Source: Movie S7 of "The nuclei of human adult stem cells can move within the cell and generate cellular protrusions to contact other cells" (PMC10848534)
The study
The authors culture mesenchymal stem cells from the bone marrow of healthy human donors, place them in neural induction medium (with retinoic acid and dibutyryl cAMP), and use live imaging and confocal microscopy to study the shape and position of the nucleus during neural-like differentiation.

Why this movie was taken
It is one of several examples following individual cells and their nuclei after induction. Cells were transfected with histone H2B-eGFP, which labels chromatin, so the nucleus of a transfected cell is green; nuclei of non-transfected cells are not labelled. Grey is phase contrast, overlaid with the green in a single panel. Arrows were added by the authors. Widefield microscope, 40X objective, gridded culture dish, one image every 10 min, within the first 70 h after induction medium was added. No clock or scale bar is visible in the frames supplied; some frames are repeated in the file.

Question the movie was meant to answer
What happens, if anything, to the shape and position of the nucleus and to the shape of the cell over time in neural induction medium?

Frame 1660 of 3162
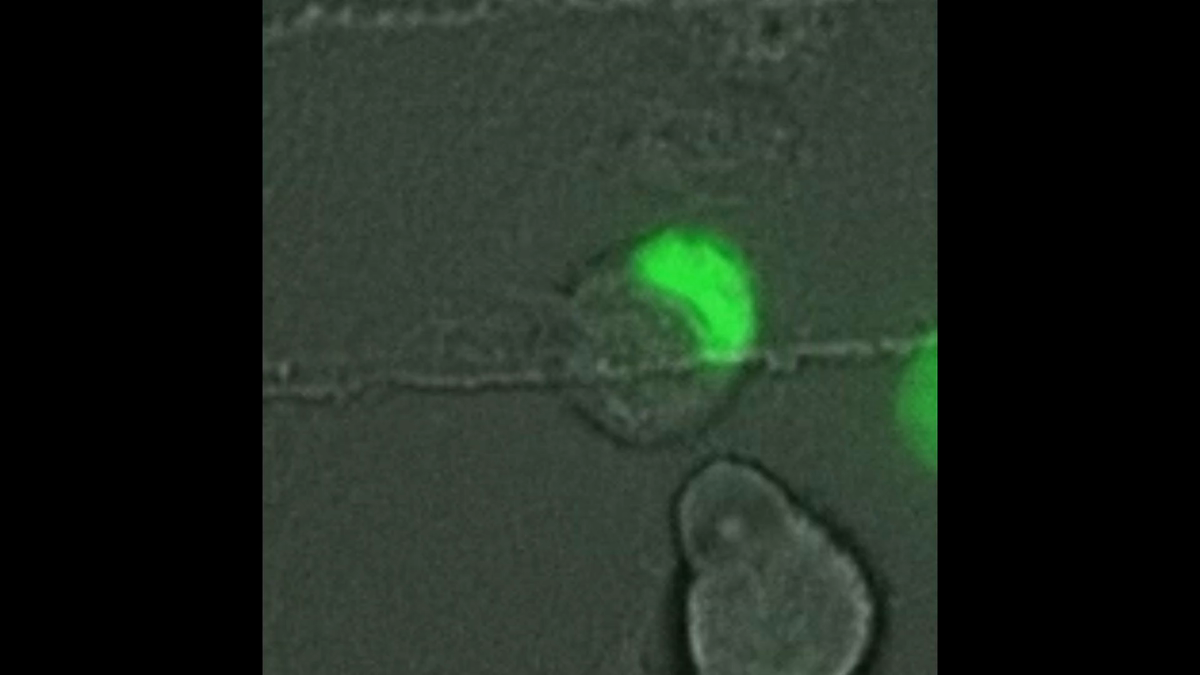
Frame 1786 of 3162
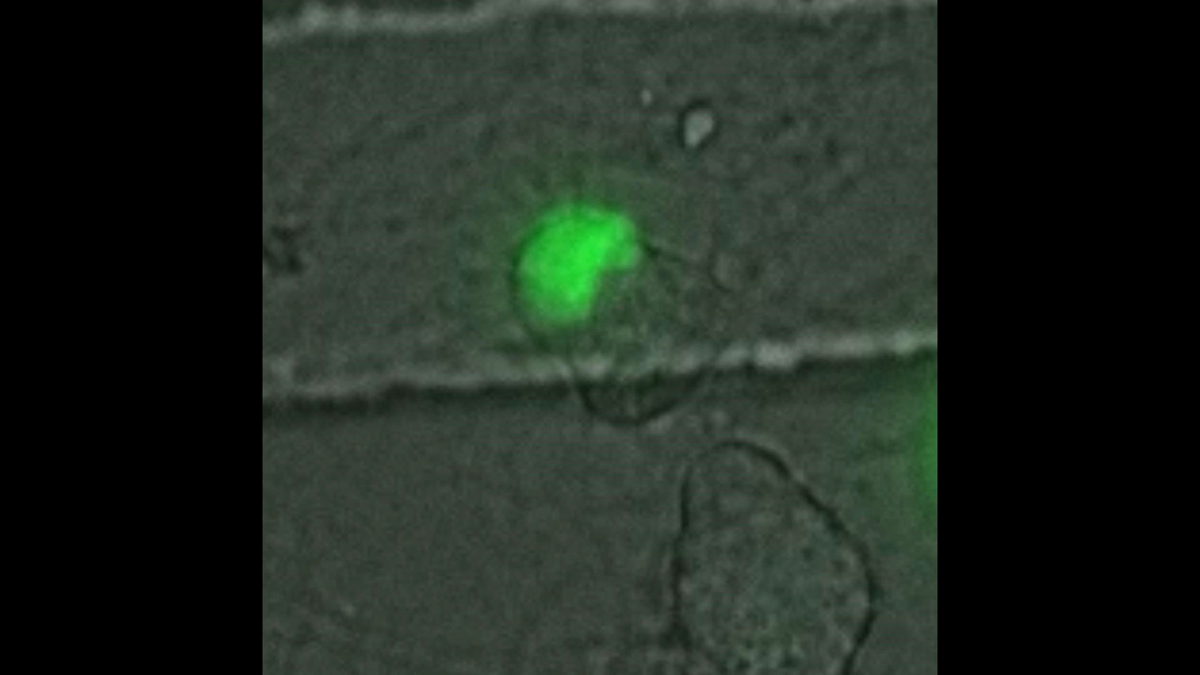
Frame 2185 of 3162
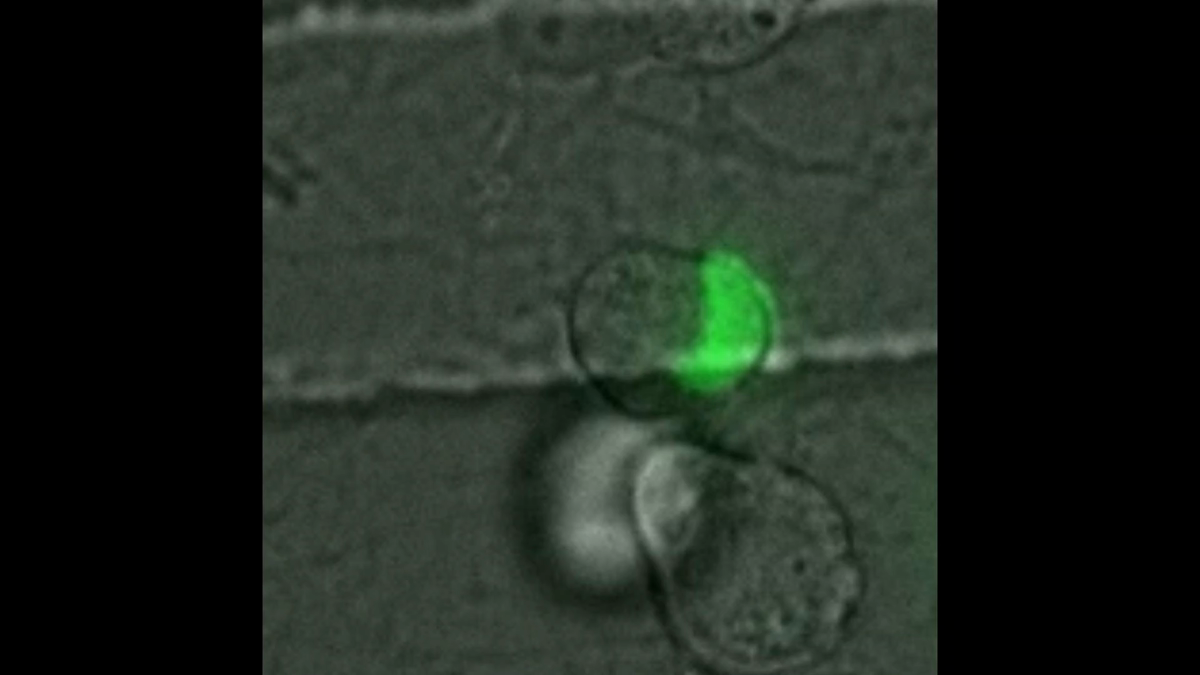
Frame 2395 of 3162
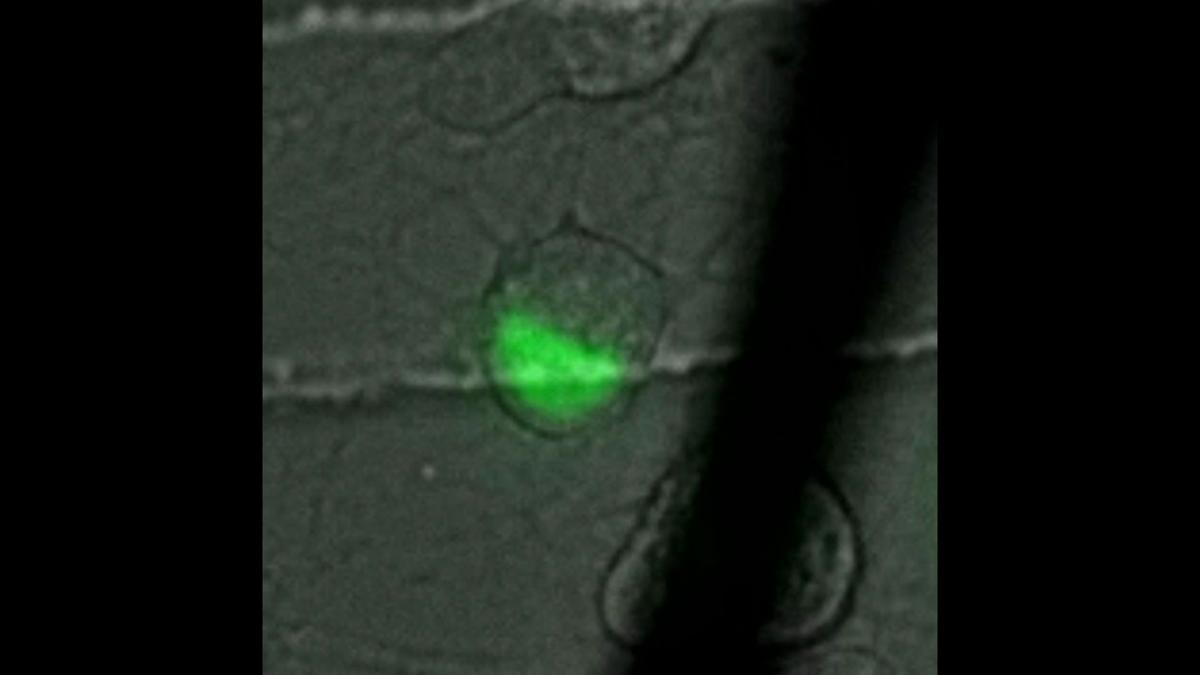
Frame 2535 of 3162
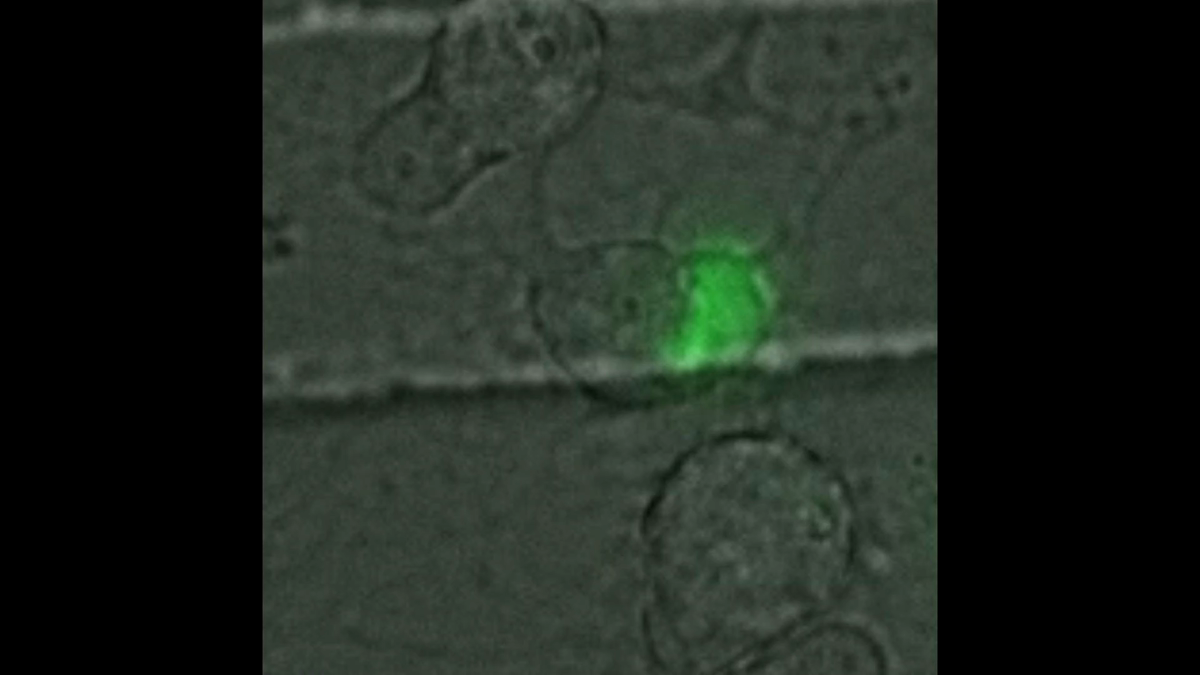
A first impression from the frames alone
Pointed corners, strands and stalks repeatedly form opposite the nucleus. Seen: whenever the rounded marked cell shows a pointed corner or thin fibre, it usually lies roughly across the cell from the nucleus, although the nucleus is at different clock positions: 1624 (corner on the far flank), 2395 (peak with strands), 2526-2535 (thin lines), 2616 (fibres by the grid line), 2797 (short stalk) and 2977 (pointed corner). At 3158 the lower neighbour has a thin stalk opposite its tapered, probably nucleus-bearing tip. The third cell has a thin process opposite its lobe, though its nuclear position is unclear. Inference: the orbiting nucleus may mark one end of a cell axis whose other end holds adhesions or starts a process. If so, nuclear position could select, or follow, the site of a future process. Exceptions at 1444-1478 (corner not clearly opposite) and 1786 (lines near the nuclear corner) mean the link is not absolute.

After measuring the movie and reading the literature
Cell corners stay anchored while nucleus circles past
In a rounded human stem cell, pointed corners and thin strands lie more often than not on the side away from the circling nucleus, but in most stretches of the movie they keep their place on the dish while the nucleus travels, so they look like leftover attachments rather than sites chosen by the nucleus.

What counts against the finding comes first. The automated fibre measure finds no preference for the side opposite the nucleus, although it detects hand-marked fibres only moderately well. Neither measured companion movie reaches significance (S4 p=0.07, S5 p=0.20). The proposal that the nucleus selects a process site needs evidence that the nucleus moves first and that a corner becomes a neurite. A lag scan gave no interpretable peak and no corner was followed to a neurite; adhesion, actin and centrosome markers are absent.

What is seen: the marked cell rounds up and its peripheral nucleus circles. In 51 images of this one cell I marked 67 corners or strands, not blind. Of these, 42 lie more than 120 degrees from the nucleus and 7 within 60 degrees, beyond circularly shifted nuclear positions at the limit of that test (p=0.02). The first reader's lean is therefore present by hand marking, with several exceptions.

Do the strands follow the nucleus or the dish? I gave both models the same freedom to choose features and reference angles. The dish-fixed model fits better in 5 of 7 stretches of the movie, clearly in three, where errors are 13-20 degrees against 40-46. The nucleus-following model fits better in 2 of 7, poorly. An unselected step test did not separate them. Automated profiles persist better in dish coordinates at lags of one and three images, but the interval at six images includes zero. In S4 the projections are plainly dish-fixed (9 against 39 degrees) while the nucleus makes more than a full circuit; S5 hardly separates the models (45 against 48).

The source paper already says that body projections stay in place while nuclei move and shows it in Fig. S3. It does not measure angles. Its fixed images in Figs 2D and 3 show processes leaving mostly away from the nuclear protrusion, without comment. The group's earlier paper describes a kidney-shaped nucleus moving around the cell, a leading nuclear lobe during migration, and no major change in nuclear positioning as neural-like shape is gained. Rounding HeLa cells leave retraction fibres.

I read the corners as leftover attachments, visible mostly where the nucleus is not. The attachment identity and the masking by nuclear bulk are inference. A coupling in which anchors bias where the nucleus dwells is possible but untested. The claim covers one cell here and two companion cells only.

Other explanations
1. Anchors and nucleus are mechanically coupled, so the nucleus dwells on the free side. For: residual antipodal excess (24 of 67), S10 by eye, fixed-cell images with processes away from the nucleus (Fig. 2D, Fig. 3), and a leading nuclear lobe in migrating cells. Against: in S4 the nucleus passes both projections (10 of 28 features within 60 degrees). Missing test: force or adhesion perturbation. About 15%.
2. Nuclear position selects a future process site (first reader). Missing test: which moves first; lag scan gave no interpretable peak and no corner was followed into a neurite. Against: dish-fixed fits; the group's earlier paper saw no major change in nuclear positioning during neural-like shape gain. About 4%.
3. Annotation and visibility bias alone. For: one non-blind annotator, no automated enrichment. Against: weak detector; nuclear-side features were marked when present. About 11%.

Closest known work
Nearest: PMC10848534 (source, opened): same cells, projections fixed while nuclei move. Left as new: only the angular statistics, in one cell.
PMC9712539 (opened by passages): same group; kidney-shaped nucleus moves around the cell, largest lobe at the front in migration, no major change in nuclear positioning as neural-like shape is gained; no opposite-corner result in the passages read.
PMC10165398 (opened by passages): rounding HeLa cells leave retraction fibres; no orbiting nucleus.
PMC3310070 (opened by passages): centrosome position follows rather than predicts the axon; centrosome, not nucleus.
PMC4910015, PMC7521479, PMC1636330: search abstracts only.

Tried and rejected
Automatic outlines failed on many images because of the grid line and nucleus edge. Tracks chosen near 25 degrees biased the slope to zero, so they were replaced by the equal-choice fit. Automated antipodal enrichment: none, weak detector. Lag scan: no interpretable peak. Literature searches found nothing closer.

